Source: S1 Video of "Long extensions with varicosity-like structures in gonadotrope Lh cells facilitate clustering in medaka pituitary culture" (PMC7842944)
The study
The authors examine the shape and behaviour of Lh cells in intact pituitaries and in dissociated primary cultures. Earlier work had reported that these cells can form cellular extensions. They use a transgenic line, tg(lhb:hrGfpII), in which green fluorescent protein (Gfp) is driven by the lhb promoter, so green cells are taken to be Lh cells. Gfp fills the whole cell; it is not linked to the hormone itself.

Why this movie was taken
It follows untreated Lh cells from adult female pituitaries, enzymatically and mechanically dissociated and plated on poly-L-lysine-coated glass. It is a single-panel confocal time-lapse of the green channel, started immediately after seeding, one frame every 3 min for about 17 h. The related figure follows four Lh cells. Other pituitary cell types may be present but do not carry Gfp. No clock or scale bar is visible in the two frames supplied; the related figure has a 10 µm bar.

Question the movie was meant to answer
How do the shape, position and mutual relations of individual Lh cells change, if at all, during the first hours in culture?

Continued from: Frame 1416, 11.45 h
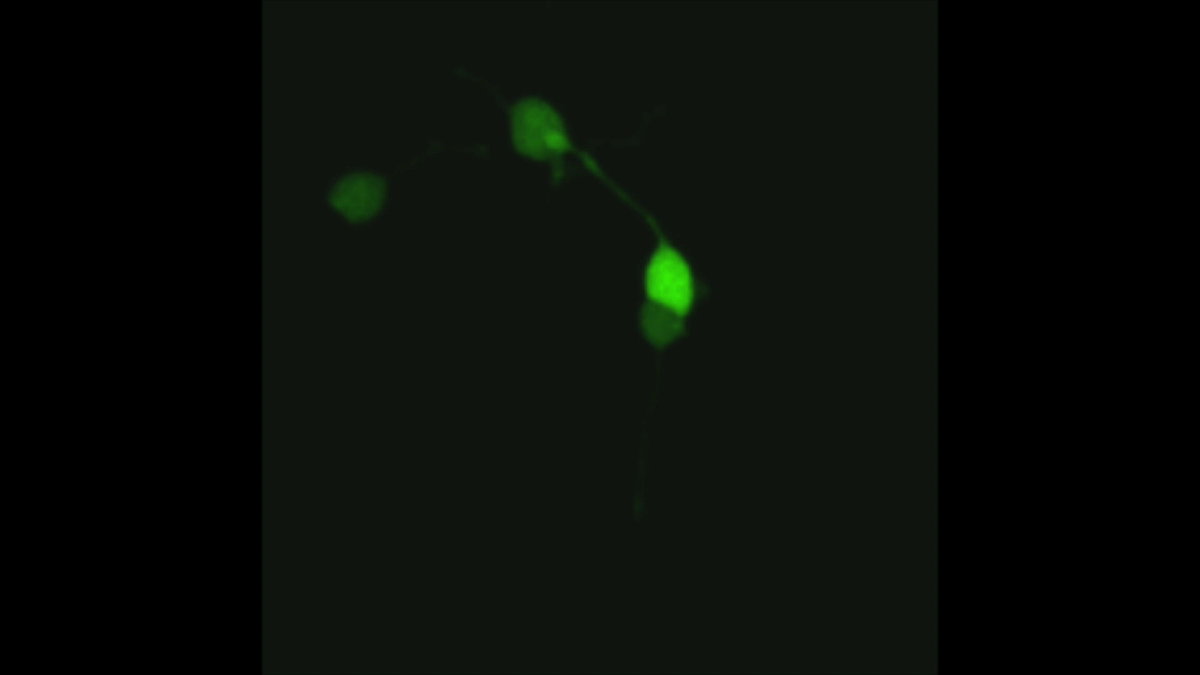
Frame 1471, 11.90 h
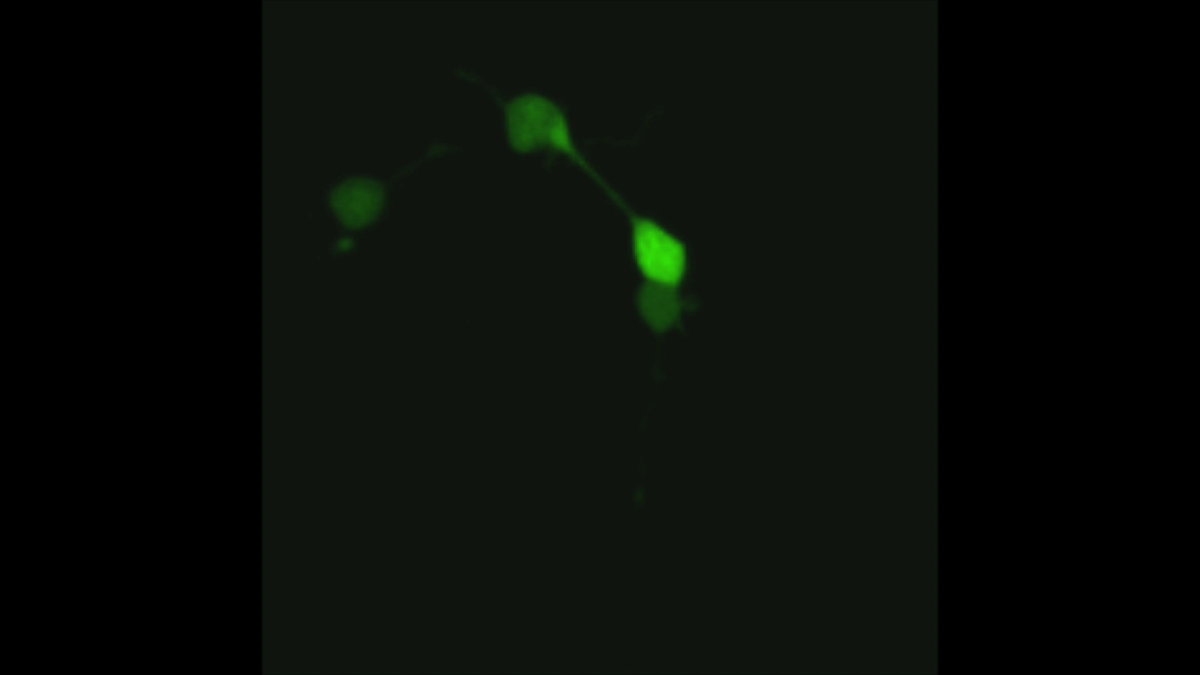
The chain's second link pulls taut and the gathering speeds up. The bipolar body advances about 4 µm in under half an hour, sliding past the flank of the large unlabelled cell (S2 transmitted light of the same culture), so the strand no longer has to bend around it and its last bend disappears by 11.67 h; movement then slows. The Gfp-rich patch on the larger upper cell spreads into a wedge at the strand's base, consistent with a load-bearing adhesion. That cell's small process briefly runs along the strand, then withdraws.

The lower cell still follows, and its interface narrows, suggesting it is stretched between link and tail. The tail looks patchy in Gfp but stays continuous in transmitted light, so it has not broken. Its tip shifts forward only at the end, perhaps because its anchor is starting to slip. The old flank bulge, now a nearly Gfp-free sphere, stays roughly in place as the bipolar body slides forward, and so ends beside the lower cell.

The smaller upper cell's process comes very close to the larger upper cell around 11.67–11.83 h, possibly touching it, then shortens as its body shifts away. Release of a weak contact is plausible, but unproven. A Gfp-containing fragment reappears beside this cell at 11.75 h, so reabsorption now looks unlikely, unless this one was newly shed.

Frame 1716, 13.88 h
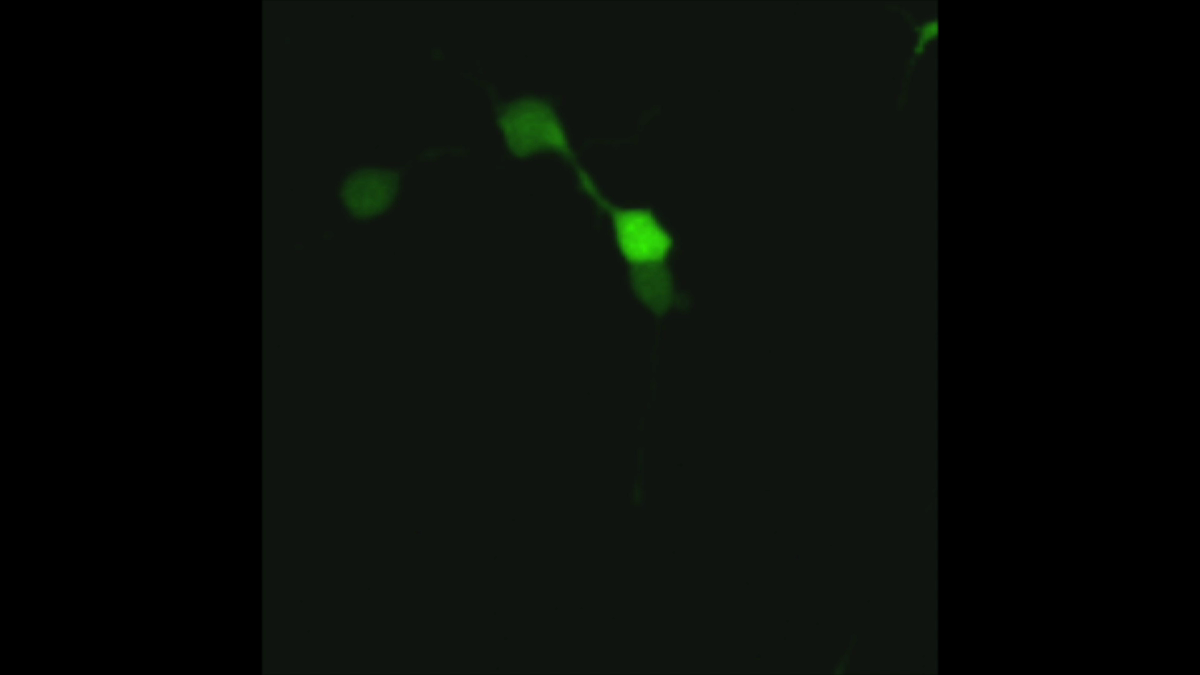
The chain keeps gathering, but slowly, and its second link changes from a taut strand to a thicker, remodelling one. The bipolar body advances a little until about 13.6 h and becomes compact and polygonal. Transmitted light of the same culture (S2 video) shows it lodged between the large unlabelled cell and debris, so its angular outline and its stop may be partly imposed by these neighbours. A Gfp-rich swelling appears beside the larger upper cell by 12.56 h, and the thickening then lies progressively nearer the bipolar cell. The patch on the upper cell fades as well, so the exploring ending is probably partly withdrawing, although cytoplasm may simply be redistributing. The final kink suggests lower tension.

The lower cell follows and tapers toward its tail, whose tip wavers by about 2 µm without a sustained advance, so the anchor slippage suggested earlier was not sustained.

After 13.22 h, the smaller upper cell shifts toward the larger one and tapers into its process, still bound to its unlabelled partner. The larger cell briefly puts out small spikes on the facing side, but no lasting contact forms. The fragment changes sides, then disappears, so it was loosely held.

Gfp-containing processes enter from outside the field from about 13.1 h, most clearly a branched one, probably from other Lh cells extending or migrating.

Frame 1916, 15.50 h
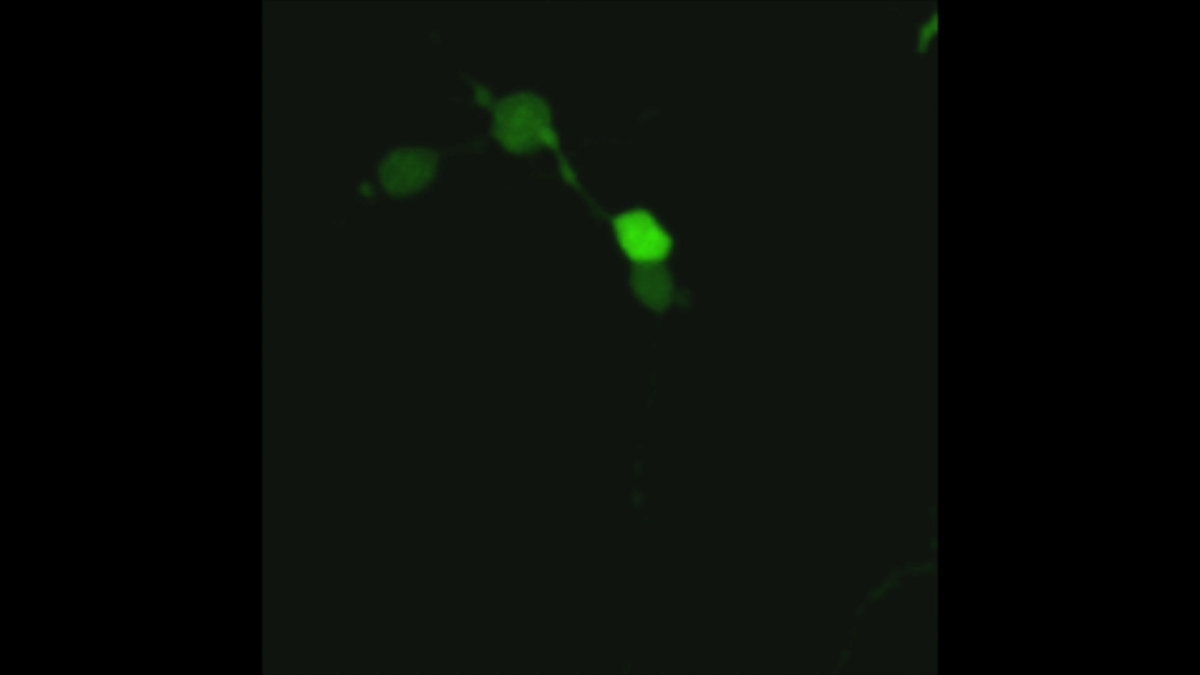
The gathering shifts to the smaller upper Lh cell, which probably joins the chain through a third link. Its process reaches the larger upper cell's margin at about 14.05 h. Its body advances roughly 2 µm before that and 4 µm afterwards, mostly by 14.9 h, so traction on the substrate probably starts the movement and the new contact helps complete it. Transmitted light of the same culture (S2 video) shows its unlabelled partner still attached and drawn out into a long tail behind it, so the link may move two cells. A Gfp-containing fragment appears at the flank, is left behind, then shifts toward the rear by 15.50 h, consistent with a weak tether.

The bipolar and lower cells stay almost still, with the tail tip in place, suggesting balanced forces or physical confinement. The second link's swelling moves back toward the upper cell, which rounds up and again sends a thin loop around the unlabelled cell at its side. Its opposite process lets go of the unlabelled cell it had reached, between about 14.6 and 15.1 h, and becomes short and thick. A Gfp-rich patch forms on that side from 14.15 h and advances onto this process; the bipolar cell's ending may be exploring past its partner, or the upper cell may be drawing its own cytoplasm into the retracting process.

The outside process extends further into the field without meeting the chain.

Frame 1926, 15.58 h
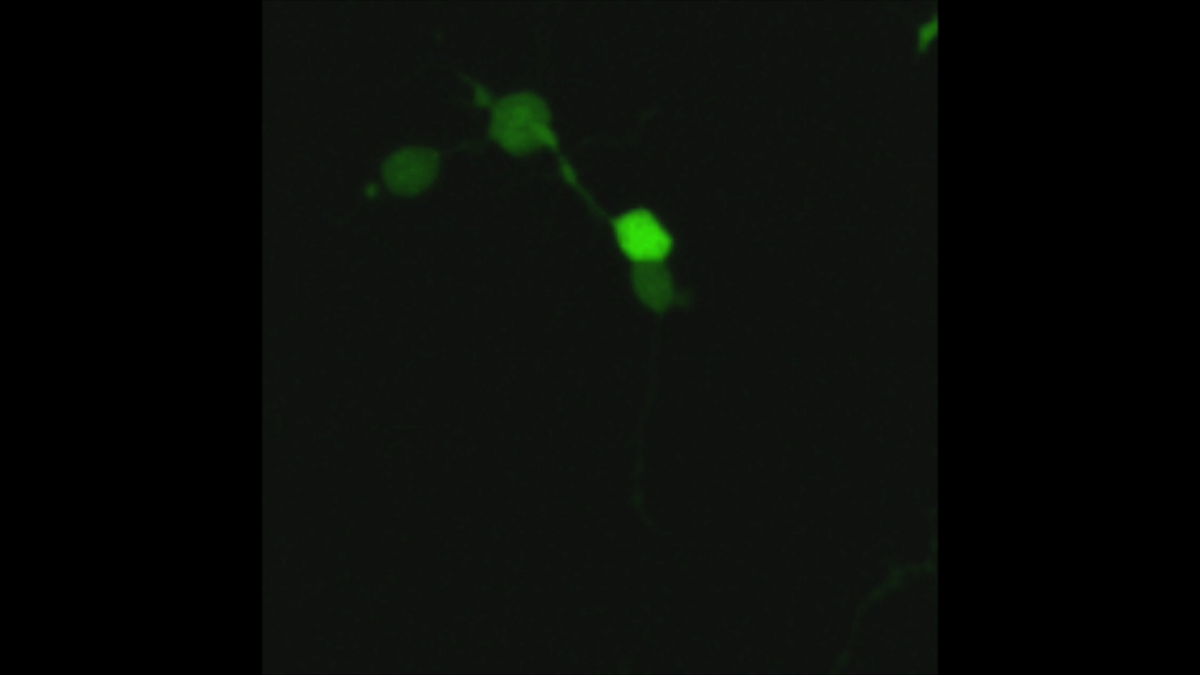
The chain is at rest mechanically over these five minutes: no Lh cell body moves by more than about half a micrometre, which is no more than it wavers between neighbouring frames. Forces along the links are therefore balanced or weak on this time scale. The smaller upper Lh cell keeps its faint connecting strand to the larger one, and the fragment stays close at its rear. A thin Gfp-containing trail now shows beyond the fragment. Transmitted light of the same culture (S2 video) shows the unlabelled partner occupying that place, so both probably lie on its surface, perhaps as material left by the Lh cell, rather than on a free trailing strand.

At the second link, the Gfp-rich wedge on the larger upper cell is not clearly different, so these frames do not settle whether it is the bipolar cell's exploring ending or the upper cell's own cytoplasm.

The lower cell's tail, the larger cell's side branch and the outside process all look more continuous at once, which reflects better-preserved faint signal rather than simultaneous growth. The tail is thus an intact, very thin anchored process.

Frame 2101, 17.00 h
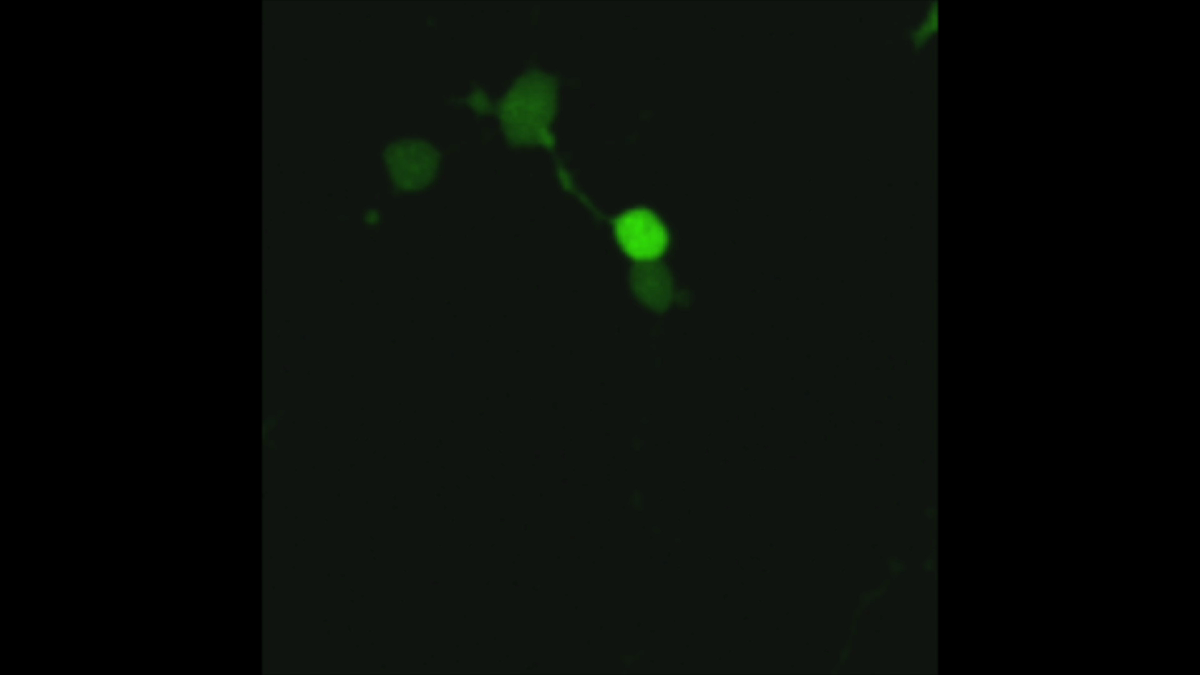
Gathering stalls, and the third link now looks doubtful. The smaller upper Lh cell rounds up against its unlabelled partner and advances no further, while its Gfp-containing strand toward the larger cell fades to a short stub by 17.00 h. Transmitted light of the same culture (S2 video) still shows a thin, frayed strand, so the link is weakening but complete detachment is unproven. Its fragment moves away, mostly before 16.05 h.

The larger upper cell stays in place while its opposite process flares, then condenses after 16.29 h into a necked, growth-cone-like bulb with fine filaments. After 16.77 h its body elongates away from the chain by about 1 µm, drawing out toward fine far-side filaments. In the wider S2 view these point to a hanging process of another Lh cell just outside this field, so a further Lh contact may be starting to pull it. The Gfp-rich wedge stays at its margin but covers less of the body, leaving the exploring ending unresolved.

The second link persists with redistributed swellings and a slight bend, so the upper cell's shift barely loads it. The bipolar cell rounds up, but its flat interface with the lower cell holds. Lh cells thus repeatedly extend, connect and reposition without added Gnrh, to Lh and non-Lh neighbours alike, with contacts of unequal durability.

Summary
Isolated Lh cells act as mechanically active explorers, extending processes that grip substrate or neighbours and can probably pull bodies together. Four separate cells are present at 0 h, and only one is already clearly bipolar. All protrude by 2.79 h without added hormone. The bipolar cell's filaments briefly touch the lower cell from about 1.65 h and hold it by about 4 h; that cell's body then approaches while its tail stays anchored, and the neck between them broadens into a flat interface after about 8.1 h. From about 6.4 h, the bipolar cell's other process, which first grips and rounds a large unlabelled cell, probably joins the larger upper cell. The strand tightens and shortens, gathering the pair mainly between 9.1 and 13.6 h. Transmitted light of the same culture (S2 video) shows that unlabelled cells take part: the larger upper cell draws one to its side, and the smaller upper cell pulls onto another before moving back toward the chain by 15 h through a third, uncertain link. Gathering then stalls. Overall, the lower cell travels about 36 µm (five of its diameters), the bipolar cell about 17 µm, and the larger upper cell about 3 µm. Persistent Gfp differences across the interface argue against cytoplasmic fusion.

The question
This movie answers the question clearly for shape and position, and partly for mutual relations. Individual Lh cells change from mostly round and separate (0 h) to process-bearing with a first lasting contact (4.94 h), then form a chain (10.65 h) that tightens (13.88 h). The chain's flat interface and second link persist to 17.00 h, whereas the smaller upper cell's connection is then frayed or lost. In mouse pituitary slices, GnRH drives process growth and repositioning of gonadotropes (PMC5595155); here both occur without added Gnrh. Contacts are not confined to Lh cells, so homotypic preference cannot be inferred. Cytoplasmic Gfp cannot show junctions, signalling, hormone release or unlabelled partners; companion Ca2+-uncaging movies (S3, S4) are described as showing calcium signals passing along an extension and across a cell border in other cells, but these links were not tested. Four cells on one dish cannot establish how typical this is, and displacement alone does not prove pulling.

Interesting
1. *Bodies move after contact while processes shorten.* This could be a way for scattered gonadotropes to cluster. I am fairly confident in the sequence, moderately in towing over crawling. Laser-cutting the link should stop or recoil the bodies; blebbistatin and traction-force imaging would test for contractility.

2. *Unlabelled cells serve as anchor, route and cargo.* The bipolar cell's ending follows a large unlabelled cell before it runs along its partner's process (6–9.3 h), and the larger upper cell's ring-shaped process draws a small one in by about 6 µm (9.2–10.5 h). Confidence is high that these contacts occur, low for what they do and for surface exploration of the Lh partner, which could be moving its own cytoplasm. Markers for the other pituitary cell types, two membrane labels and cadherin imaging would resolve this.

3. *The flank bulge loses its Gfp within minutes after 3.51 h but survives as a sphere.* It travels beside the bipolar cell until about 10.2 h, then stays near one place as the bipolar body slides on, so it ends beside the lower cell. This fits a sealed-off, leaking bleb left behind rather than handed over. Confidence is moderate. Membrane labelling and a membrane-integrity dye would test whether it had detached.

